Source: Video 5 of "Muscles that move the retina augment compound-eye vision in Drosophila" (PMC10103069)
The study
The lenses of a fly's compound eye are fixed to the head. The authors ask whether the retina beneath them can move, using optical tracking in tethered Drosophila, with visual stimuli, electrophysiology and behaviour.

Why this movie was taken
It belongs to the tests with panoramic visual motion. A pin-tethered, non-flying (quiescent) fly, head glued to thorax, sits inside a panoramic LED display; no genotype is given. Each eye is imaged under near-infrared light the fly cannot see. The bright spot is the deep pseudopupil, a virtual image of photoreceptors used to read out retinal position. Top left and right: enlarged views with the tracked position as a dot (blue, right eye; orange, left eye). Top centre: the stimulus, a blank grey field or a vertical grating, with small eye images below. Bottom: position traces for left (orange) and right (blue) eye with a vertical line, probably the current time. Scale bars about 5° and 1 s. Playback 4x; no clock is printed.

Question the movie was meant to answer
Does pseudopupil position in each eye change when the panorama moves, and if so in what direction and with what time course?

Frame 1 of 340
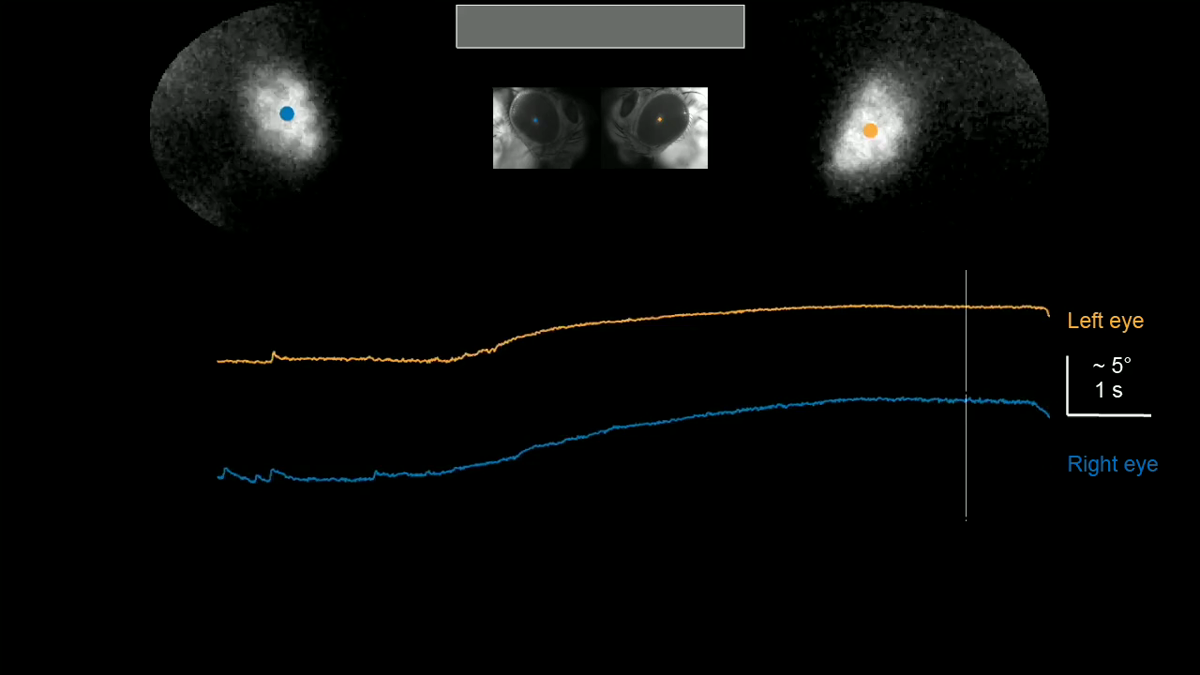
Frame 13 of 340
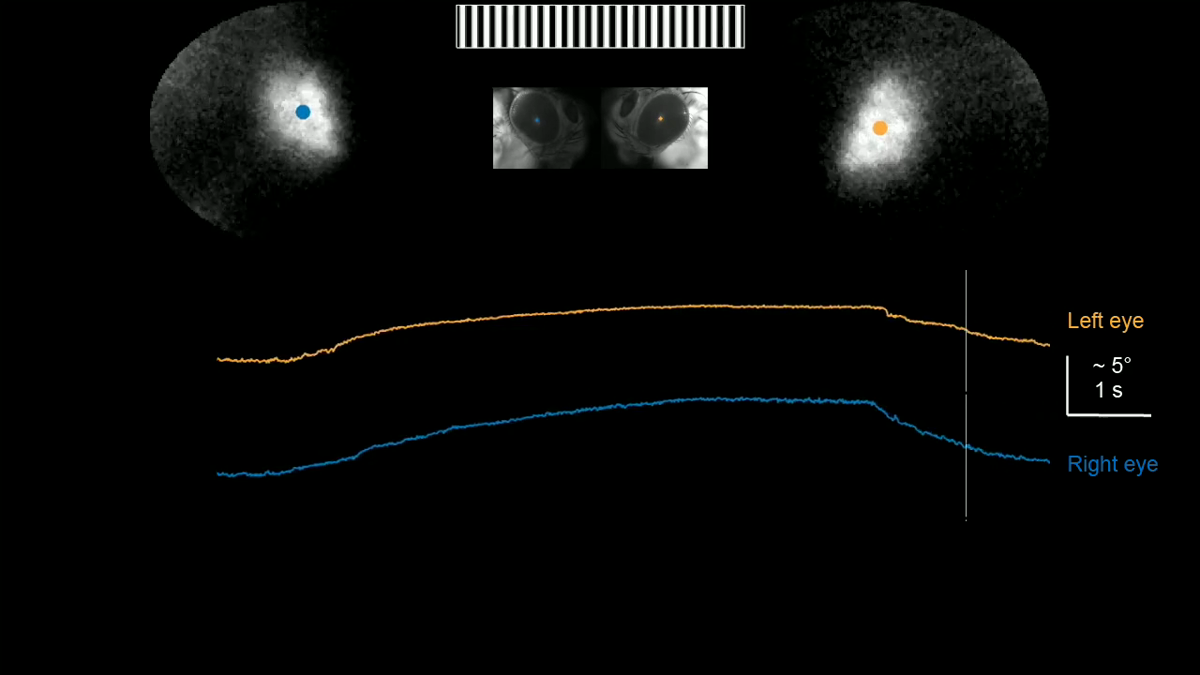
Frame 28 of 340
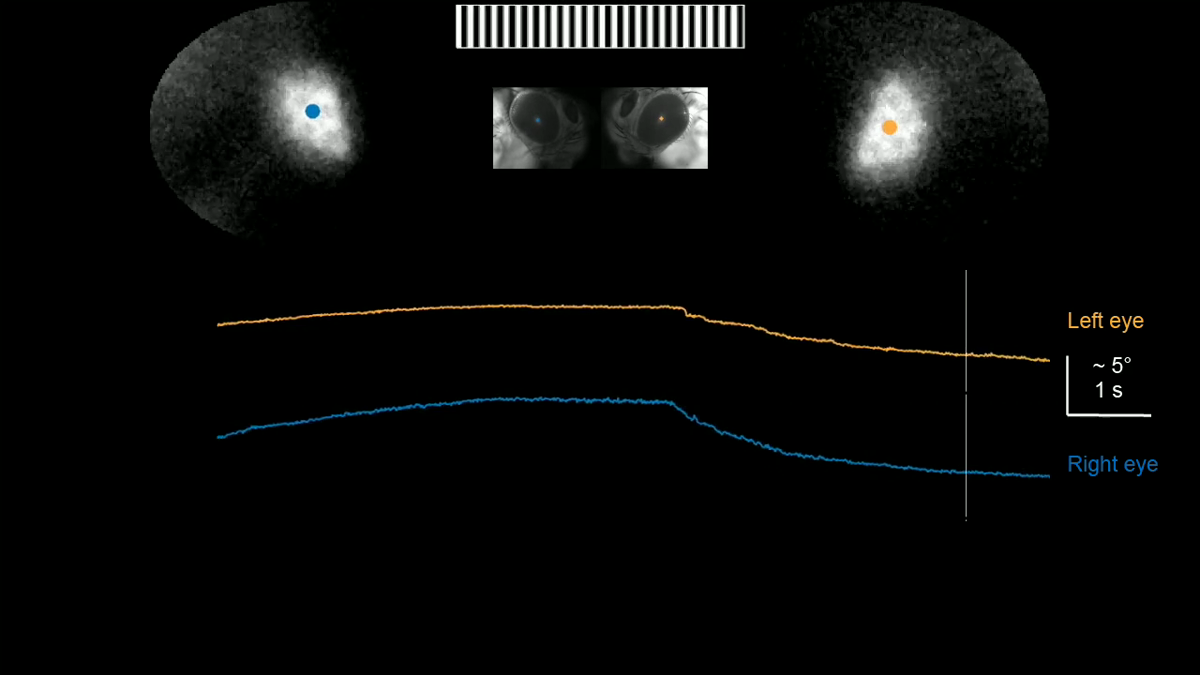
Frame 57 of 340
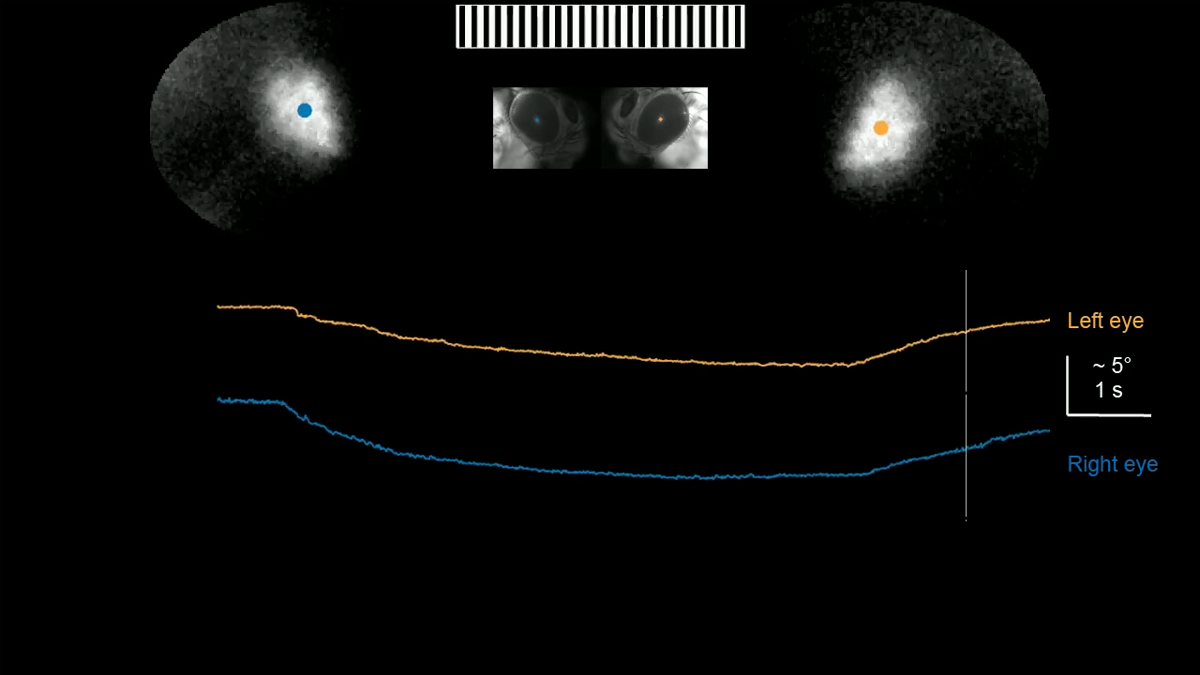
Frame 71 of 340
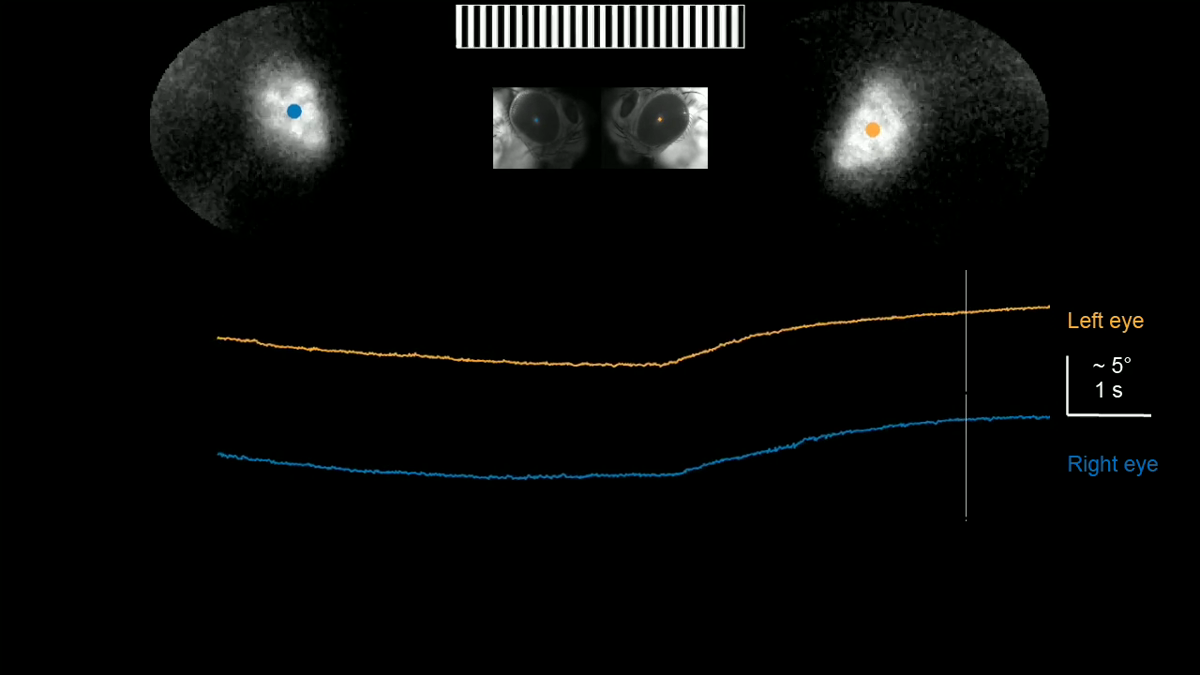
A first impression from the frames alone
Unplotted vertical retinal component in the right eye that appears to reverse its coupling to horizontal movement mid-movie. Seen: only one position axis appears to be plotted, but the tracked point also moves up and down by a small amount, at most about 1° if the scale is the same on both axes. In bouts 1-4 the medial position is higher (frames 117-136) and the lateral position lower (frames 1, 88, 165-175). In bouts 6-8 this flips: the medial position is lower (frames 214-223, 301-310) and the lateral position higher (frames 245-252, 340). In bout 5 the path curves, first up and then down. The horizontal sign and the stripe direction rule do not change. Inference: a head or camera tilt would give a fixed coupling sign, so the flip suggests that the same horizontal shift can be produced by different mixes of pull from two or more retinal muscles with different axes. The displacement is only a few display pixels, so it needs the raw tracks.

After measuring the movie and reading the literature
Fly retina also shifts vertically during sideways tracking
While one fly's right retina tracked stripes moving sideways it also shifted up or down by up to about 1°, and the tilt of its path differed between bouts (clearly one way in 2 of 8, the other way in 3 of 8), but whether this is an organised change of muscle use is untested.

The decisive tests, recording or driving each retinal muscle alone in several flies, cannot be run here, and the test for an ordered switch was marginal. What can be settled is the movement itself.

A fly's lenses are fixed, but two small muscles per eye can slide the retina beneath them. In this movie a resting fly tracks a grating moving alternately left and right. The plotted trace is horizontal only. The first reader saw that the right eye's spot also moves vertically, with a tilt that reverses midway.

The vertical movement is real in the right eye. With the tracking dot masked and the spot registered, the path tilts one way in 2 of 8 bouts (3-4), the other way in 3 of 8 (6-8), and is near flat in 3. Net shifts reach 3.9 display pixels, about 0.9°. A known 1.5-pixel shift was recovered as 1.51. The early pattern is thus weaker than described.

Head motion does not explain it: nearby cuticle does not follow the spot. Shape bias matters, since the authors track the centroid of a thresholded blob. In the left eye most apparent vertical shift vanishes on registration, and there is no reversal. In the right eye the spot's edges disagree, so some bias may remain. Yet in 13 of 35 overlapping windows where horizontal position is almost still, the right spot moves vertically by over 1.5 pixels.

Several measurements count against a strong reading. Slow vertical wander with the same spectrum reproduces the sign change in 3% to 6.5% of simulations, for a split chosen after looking. In 7 of 7 grey intervals the vertical change is at most 0.65 pixels, so free drift is not well supported either. In movie 7, tilt is positive in 5, negative in 2 and flat in 3 of 10 right-eye bouts; in flight the right eye is positive in 7 of 8. No movie shows a clean ordered reversal, and the movies may share one fly.

The best reading is a slow vertical component, not fixed by horizontal position, in this one right eye. Changing proportions of pull from the two muscles, which insert at different heights, is plausible but untested.

The paper plots averaged tilted paths and, for spontaneous flight movements, different heights at the same horizontal position. A review notes the two muscles are not always synchronous, giving complex two-dimensional movements. What remains new is the bout-by-bout variation during repeated horizontal tracking: a new instance of a known kind.

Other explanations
1. Centroid bias from spot shape. For: removes most left-eye vertical shift and shrinks the right b1-2; right edges disagree. Against as the whole right-eye story: registration with the dot masked keeps b3-4 versus b6-8. Likelihood as the whole right-eye effect 0.12; a residual two-dimensional bias in a compressed display movie is not excluded.

2. Head, camera or pin movement. Against: cuticle slope -0.003 versus 0.086 expected, also near zero in movies 6 and 7. Likelihood 0.03.

3. An organised switch of muscle combination between bouts 4 and 6. For: 3 of 3 late bouts negative, and vertical change largely confined to grating motion. Against: only 2 of 4 early bouts clearly positive, marginal p, one eye, no clean repeat. Likelihood 0.1.

4. Passive hysteresis with a fixed muscle mix. For: curved return paths, all four lateral strokes start upward. Against: a fixed loop does not change sign. Likelihood 0.1 alone.

5. Vertical drift unrelated to the stimulus. For: surrogate tests do not clearly reject slow wander. Against: little movement in 7 of 7 grey intervals, though these are short. Likelihood 0.2, as one form of the preferred explanation.

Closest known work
Nearest: PMC10103069 (source, opened). Same: two muscles per eye, two-dimensional retinal movement, vertical optokinetic response, tilted average x-y paths, loose x-y relation in spontaneous flight movements. Left as new: bout-by-bout variation, including change of sign, of the vertical component during repeated horizontal tracking.

PMC4126468 (review, opened at selected passages). Same: firing drops in MOT and MOS not always synchronous, taken to reflect complex two-dimensional photoreceptor movements; moving stripes change MOT firing. Different: other fly preparations, no x-y path over repeated horizontal bouts.

PMC8894348 and PMC5584993 (abstract openings only). Light-driven photoreceptor microsaccades, not slow muscle-driven tracking.

PMC7511321 (abstract opening only). Humans: optokinetic rotation can induce vertical vergence; loose analogy.

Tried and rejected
- Rigid head or camera motion: rejected by cuticle tracking.
- Tracker-only artefact: rejected for the right eye b3-4 versus b6-8; accepted for most of the left-eye shift.
- First registration with dim background: smaller shifts, b1-2 near zero; repeated on the spot alone, where net slope in b1-2 is still near zero.
- y as a fixed curve of x: rejected.
- Stimulus speed change, or a plot axis that mixes in y: rejected.
- Vertical drift running freely in grey: not supported, 7 of 7 intervals at or below 0.65 px.
- Mean of spot edges as translation: not relied on, edges disagree.
- Movie 7 left-eye segmentation failed, redone.
- Centroid-only result that movie 6 right eye is always positive: corrected by registration to 7 of 8.
- Small-panel dot y: not usable, slope about zero.
- Cannot be run here: single-muscle activation, raw tracks, independent flies.

